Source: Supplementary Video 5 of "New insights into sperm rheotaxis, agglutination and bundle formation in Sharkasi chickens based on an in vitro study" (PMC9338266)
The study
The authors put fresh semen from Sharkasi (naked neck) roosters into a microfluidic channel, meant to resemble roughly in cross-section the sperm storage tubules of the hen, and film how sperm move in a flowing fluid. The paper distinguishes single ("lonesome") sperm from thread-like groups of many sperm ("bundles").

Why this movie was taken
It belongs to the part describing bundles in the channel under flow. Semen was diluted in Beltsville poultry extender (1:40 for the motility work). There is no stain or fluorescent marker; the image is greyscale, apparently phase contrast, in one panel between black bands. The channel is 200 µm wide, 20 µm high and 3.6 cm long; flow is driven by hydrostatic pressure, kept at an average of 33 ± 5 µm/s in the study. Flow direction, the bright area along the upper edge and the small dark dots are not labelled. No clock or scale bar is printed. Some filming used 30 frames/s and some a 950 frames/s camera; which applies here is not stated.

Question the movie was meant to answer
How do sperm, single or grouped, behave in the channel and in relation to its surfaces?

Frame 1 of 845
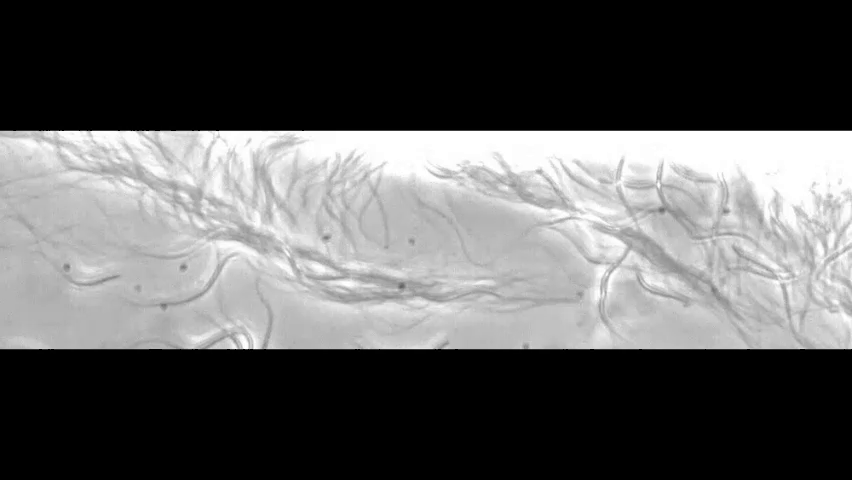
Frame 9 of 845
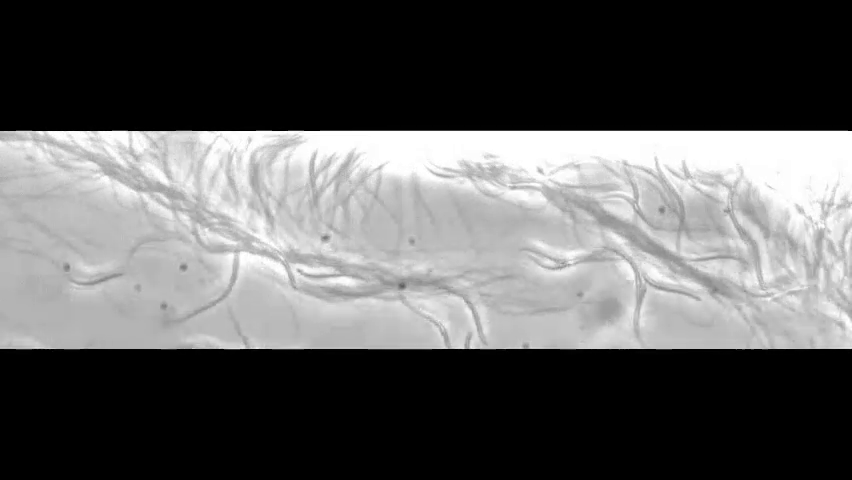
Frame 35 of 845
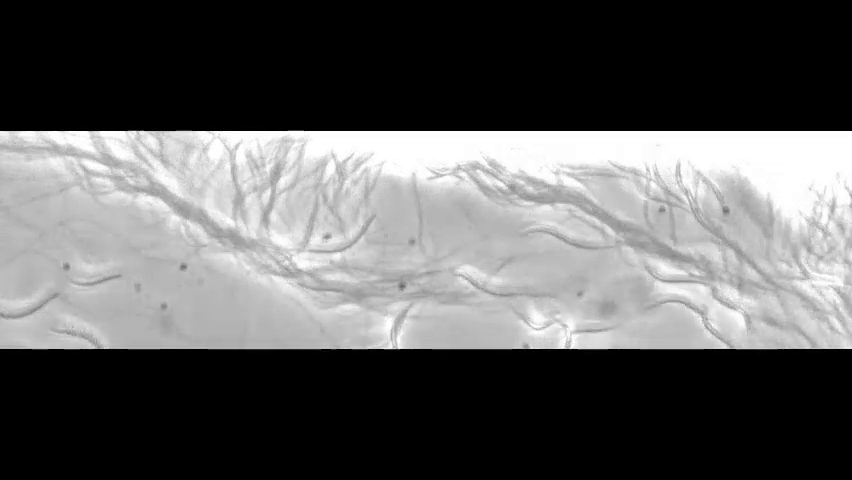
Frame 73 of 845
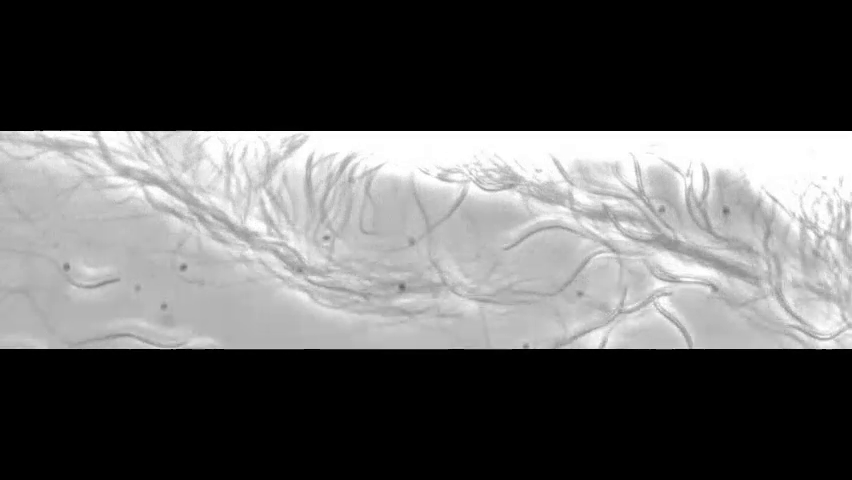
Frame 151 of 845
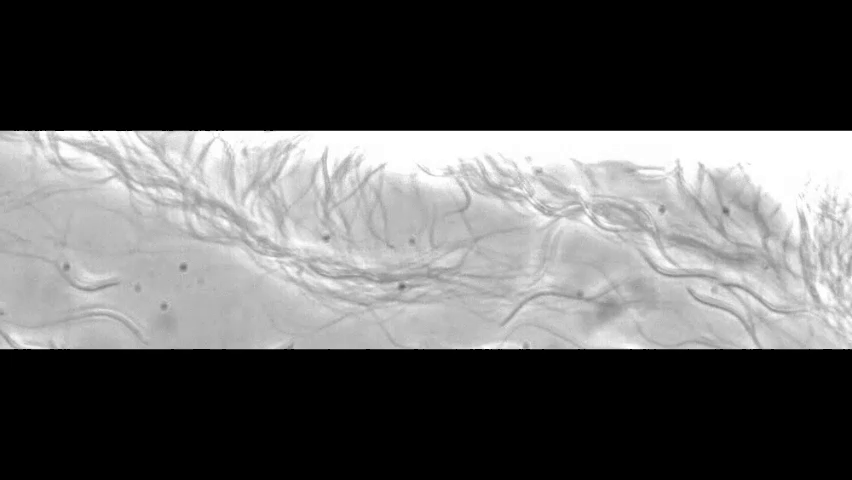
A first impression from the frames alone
A pinch point with lens-shaped openings recurs at nearly the same place in the cord. Seen: strands converge to a narrow, bright-edged waist and separate on one or both sides into lens-like loops. This occurs at about the same position in well-separated frames (1, 386, 453, 531, 555, 559, 700, 724), with similar waists slightly displaced in 97, 151, 169 and 193. Notes 9 to 12 mention pinching but treat packing as wandering. Inference: strands slipping randomly out of register would pinch anywhere, so a preferred site suggests a fixed constraint. It could be a contact with the floor or ceiling, a point where several cells stick together, the head-to-tail junction of a cohort of cells, or a node of a collective beat. It may be the mechanical hinge of the bundle. The sampled frames are too sparse to exclude coincidence.

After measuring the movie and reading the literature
Sperm-cord pinches are real; no hinge shown
A cord of rooster sperm repeatedly narrows into bright waists with lens-shaped gaps, but in the part of the cord that could be measured the narrowest points were spread about evenly, so this movie does not support a fixed hinge.

What could not be tested comes first. There is one cord in one movie, no known frame rate, no depth information and no marker, so the cause of the pinches is untested. Only the middle of the cord (s 55-210 of 321 px) could be measured cleanly, and a site used in under a fifth of frames would escape.

The pinches themselves are real. At the cited frames strands converge to a narrow, bright-edged waist with lens-shaped gaps, and neighbouring frames show them continuing.

The preferred site is not supported. My readings at the 12 cited frames already span about 80 px, more than a visible cell body. Among 761 binned width minima, 465 (61%) lie in the claimed range, where an even spread gives 60%; the fullest-bin test gives p = 0.25, while an artificial pinch in one frame in five gave p = 0.002. Bright peaks are also spread (374 of 593, 63% against 60%; p = 0.97), but this test is weak because it missed the same artificial case (p = 0.15).

Several results lean the other way. A looser threshold gives uneven positions (p = 0.009), although its control shows it is uninformative, and the left cord is uneven too. Mean width falls by about 1 px at s 165-200, inside the claimed range. In my unblinded reading of 36 spaced frames, 11 had a waist near s 105-130. Bright patches keep a weak correlation at zero shift for 40 frames.

Movement is suggestive only. The waist shifts right by 30-70 px in two of two runs measured by eye, then is lost or reappears further left. In the right cord, power over all velocities peaks at zero with a slight rightward skew; the left cord is more skewed.

The simplest account is transient convergence and crossing of moving, partly wrapped sperm, brightened by halos; that mechanism is inferred. A junction between cohorts of cells remains possible, suggested by frames 439-453 and by the neck in Video 4. None of the five other movies opened can test a fixed site.

The source paper already describes wrapping, connecting points and spiral movement, and Fig. 2A draws loops at a joined region. It does not, in what I read, measure waist position. Theory for passive filament bundles has mobile braid defects, a resemblance only. So the pinches are ordinary for these bundles, and the hinge idea lacks support here without being fully excluded.

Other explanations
1) Slow-moving junction between successive cohorts of cells: about 14%. For: frames 439-453 show a bright gap between a border-side dark group and a right-hand dark group, shifting right; Video 4 has a similar neck behind its heads. Against: heads and tails cannot be assigned in the main movie; several waists often coexist. It overlaps with the best explanation.
2) Fixed contact or clump acting as a hinge: about 8%. For: the zero-velocity peak and lasting brightness above. Against: the width minima show no excess in the claimed range, and the full bin test gives p = 0.25 where an artificial site in 20% of frames gave 0.002. A rarer site is not excluded.
3) Stationary node of a collective beat: about 3%. Against: no fixed width minimum in the tested stretch. Untested: the frame rate is unknown and consecutive kept frames correlate at only 0.33, so a fast beat may be aliased.
4) Only an optical overlap of cells at different depths or loose sperm crossing: about 3% as sole cause; it may contribute, since separate sperm touch the waist in frames 161-191 and 441-451.

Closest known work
Nearest: PMC9338266 (source, opened): same bundles, with connecting points, wrapping and drawn loops; it does not test where waists occur. Left as new here: only a measurement, in one cord, that finds no preferred waist position.
PMC9640612 (opened, passages): same laboratory, bundles formed by wrapping and a dense adhesive substance; no waist in the passages seen.
PMC8271738 (opened, passages): theory of braid defects that move along bundles of passive cross-linked filaments; similar geometry, no sperm.
PMC9591104 (opened, passages): bundle formation in bull sperm; no waist in the passages seen.
Others appeared in searches only and were not opened.

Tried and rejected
First width measure: its histogram did not respond to an artificial pinch, so it is discarded; its fullest bins (s 30 and 240) lie outside the claimed range. Second width measure: recovers 67% of added pinches against 29% by chance, and misses some hand-read waists by more than 25 px (frames 387 and 559). At prominence 1.5 px it does not discriminate. In the left cord real and added-pinch histograms were both uneven, so that cord is no clean control. Brightness histogram: kept as weak support only, since its control at 20% gave p = 0.15. Space-time correlation of width: too short-lived for a velocity. Of five frame runs viewed (161-191, 439-469, 521-551, 555-585, 689-719), I measured drift in two; frames 531-541 also looked rightward, the rest were not measured.

